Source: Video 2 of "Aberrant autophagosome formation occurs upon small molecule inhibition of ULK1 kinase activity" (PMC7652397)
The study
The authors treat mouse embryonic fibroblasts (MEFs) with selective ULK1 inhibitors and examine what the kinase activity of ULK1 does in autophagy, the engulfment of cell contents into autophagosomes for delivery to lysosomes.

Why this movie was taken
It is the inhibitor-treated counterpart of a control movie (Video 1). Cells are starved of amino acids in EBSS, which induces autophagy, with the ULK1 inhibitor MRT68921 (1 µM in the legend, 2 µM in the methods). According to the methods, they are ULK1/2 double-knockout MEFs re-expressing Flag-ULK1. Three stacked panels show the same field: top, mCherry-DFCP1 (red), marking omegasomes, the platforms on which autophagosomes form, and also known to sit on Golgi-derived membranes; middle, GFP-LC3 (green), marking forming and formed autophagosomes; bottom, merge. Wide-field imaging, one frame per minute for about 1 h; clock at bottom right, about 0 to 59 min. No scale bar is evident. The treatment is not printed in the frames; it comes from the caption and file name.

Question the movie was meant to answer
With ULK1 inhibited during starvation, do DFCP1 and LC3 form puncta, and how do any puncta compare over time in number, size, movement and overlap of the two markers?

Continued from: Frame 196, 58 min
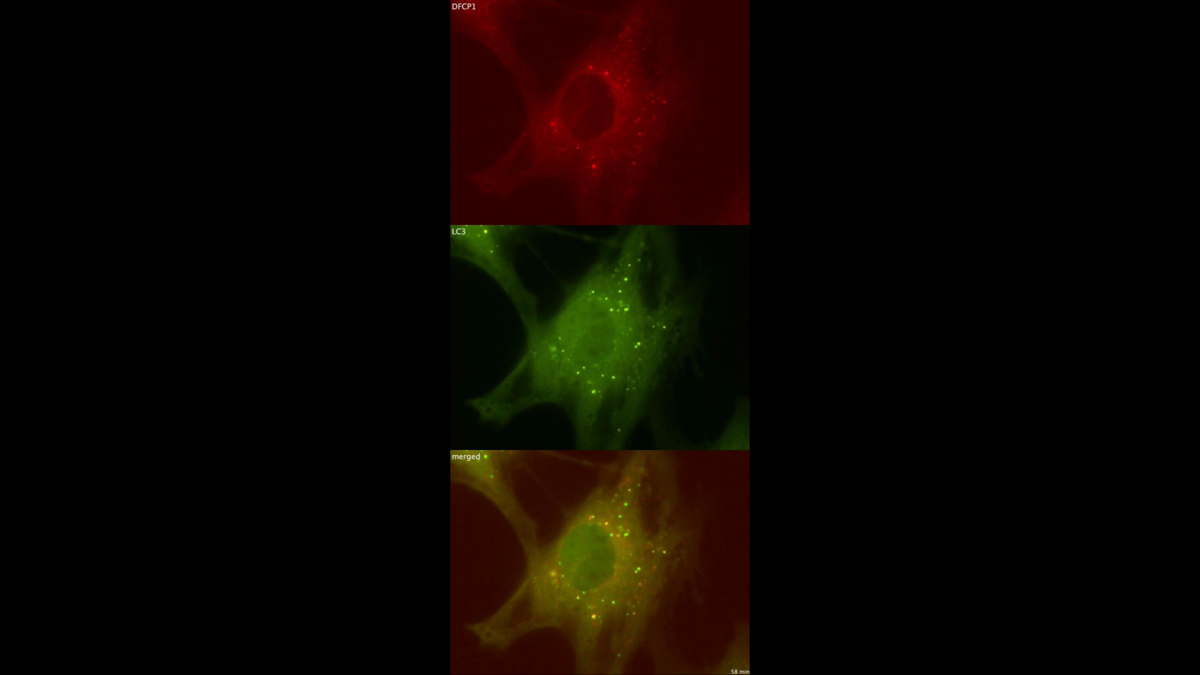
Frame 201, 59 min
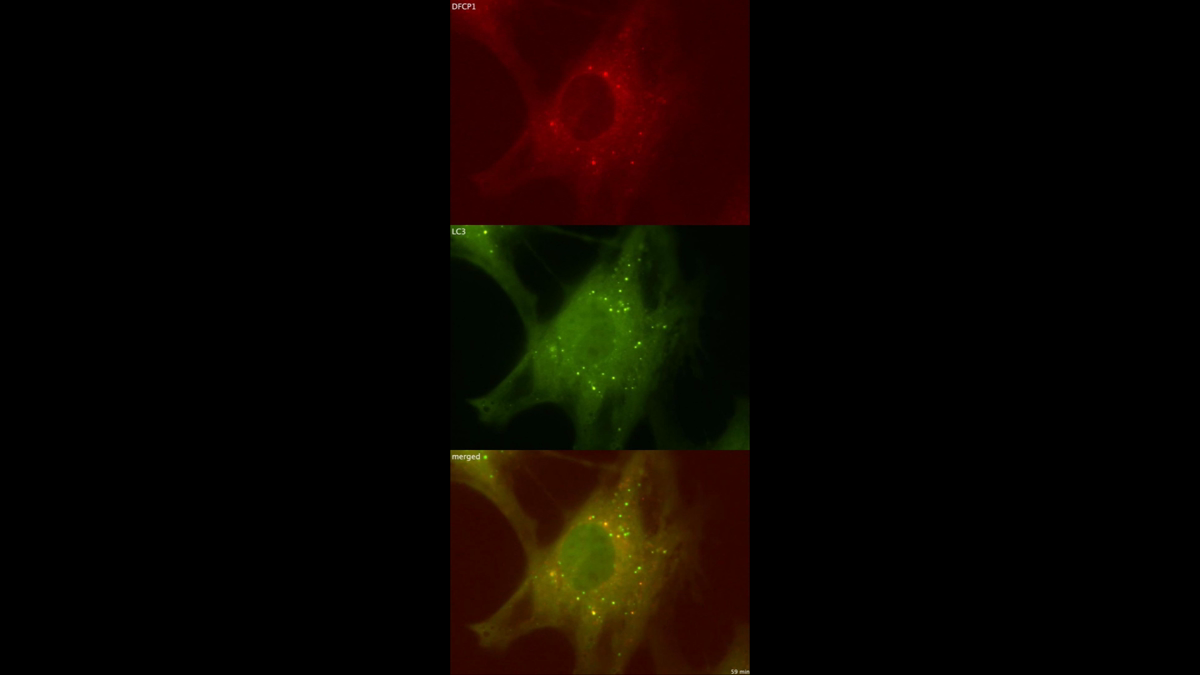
The central cell is still recruiting DFCP1 to new or growing sites as the recording ends. Over this last minute the DFCP1 spot on the nuclear edge away from the marked site brightens, and another becomes distinct just beside it, next to the LC3 puncta of the row. A weak LC3 punctum coincides with this second spot and strengthens with it, so it is probably an early phagophore, though one time point cannot show that it will mature.

Farther toward the periphery, sites go in opposite directions. Two DFCP1 spots on the side of the marked site brighten together with weak LC3, as starting omegasomes would. Two others, farther out beside the row, lose DFCP1 while their LC3 largely remains, consistent with release. Opposite changes in one minute argue against focus drift as the sole cause. At the marked site, both markers shift slightly toward the nucleus together, supporting one physically linked structure.

Over the hour, these inhibited cells formed and turned over DFCP1–LC3 sites, but sparsely: the starved control field ends with roughly four times as many bright LC3 puncta over a similar cell area. Puncta look like unresolved dots here, so size says little; autophagic flux needs a separate test.

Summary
In starved cells, the ULK1 complex normally promotes PI3P production on ER-associated membrane. DFCP1 binds this PI3P at the omegasome, LC3 is lipidated onto the phagophore growing there, and DFCP1 then leaves. With MRT68921 present, these fibroblasts were slow to show activity. At 0 min LC3 was mostly diffuse, and through about 17 min only one clear DFCP1–LC3 pair (nuclear edge, from about 2–5 min) and a faint second site formed. From about 18 min, DFCP1 spots that then gained LC3 appeared beside the nucleus, near the cell margin and in the neighbouring cell. DFCP1 left the first row site by 32 min, the margin and neighbour sites by 33–34 min and two more row sites by 36–40 min, while their LC3 stayed. DFCP1 typically stayed above half its peak for 8–11 minutes at these sites. Handovers continued to 50 min, and LC3 puncta accumulated, especially in the row. DFCP1 spots strengthened again at 52–59 min, so initiation was still under way at the end. The marked site held a slow pair and a second, later one. Two bright DFCP1 structures, at the nuclear edge and farther out, lasted the whole hour, so not every DFCP1 spot is a cycling omegasome. No rings or lysosomal delivery were seen.

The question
Yes, DFCP1 and LC3 both form puncta with ULK1 inhibited. Bright LC3 puncta in the central cell rise from about 4 (0 min) and 2 (11 min) to 15 (34 min) and 34 (50 and 59 min); bright DFCP1 spots roughly double to about 42–45 min, then fall back partly. Both stay small, and movement is mostly short-range, apart from one LC3 punctum that apparently runs toward the cell centre at 52–56 min. Overlap is partial and transient: pairs are clear at 34 min, many puncta carry LC3 alone by 50 min, and pairs and single-marker spots coexist at 59 min.

The control field (Video 1), of similar cell area, has far more of both: about 34 rising to 140 LC3 puncta, against 7 to 35 here, and about 100 DFCP1 spots throughout, against 10 to 25. Tracked DFCP1 spots last about twice as long here (median 10 against 5 minutes), although crowded control spots are harder to follow. Inhibition thus seems to make initiation rarer and each site more persistent without abolishing either initiation or DFCP1 release. LC3 puncta have similar, unresolved widths in both movies. This is one field each, with unknown display scaling and unknown completeness of kinase inhibition.

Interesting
1. The rise in LC3 puncta came only after about 20 min, whereas control puncta were already increasing in the first 15 min. Earlier work in ULK1-rescued MEFs also found MRT68921 delaying LC3 structures, from about 15 to about 30 min (PMC4416842). Slower initiation is the likely reason, but cell-to-cell variation is untested. Time the first pairs in many control, inhibited and drug-resistant M92T ULK1 cells.

2. DFCP1 leaves most sites here, yet in that earlier study most LC3 structures formed under MRT68921 still held ULK1 and ATG5 and showed no flux. Losing DFCP1 may therefore not mean that a phagophore has closed. I am fairly confident about the DFCP1 loss and unsure about closure. Image ATG5 or ULK1 with DFCP1 and LC3, and test flux with tandem-tagged LC3.

3. GFP-LC3 over the nucleus falls by roughly a tenth relative to nearby perinuclear cytoplasm over the hour. Nuclear LC3 export during starvation has been proposed, but in COS-7 and HeLa cells starvation changed the ratio only modestly (PMC2843706). I am not confident, because wide-field blur or a change in cell thickness could explain it, and the control movie shows no such relative fall. Measure the ratio confocally in fed and starved cells, with nuclear export blocked.

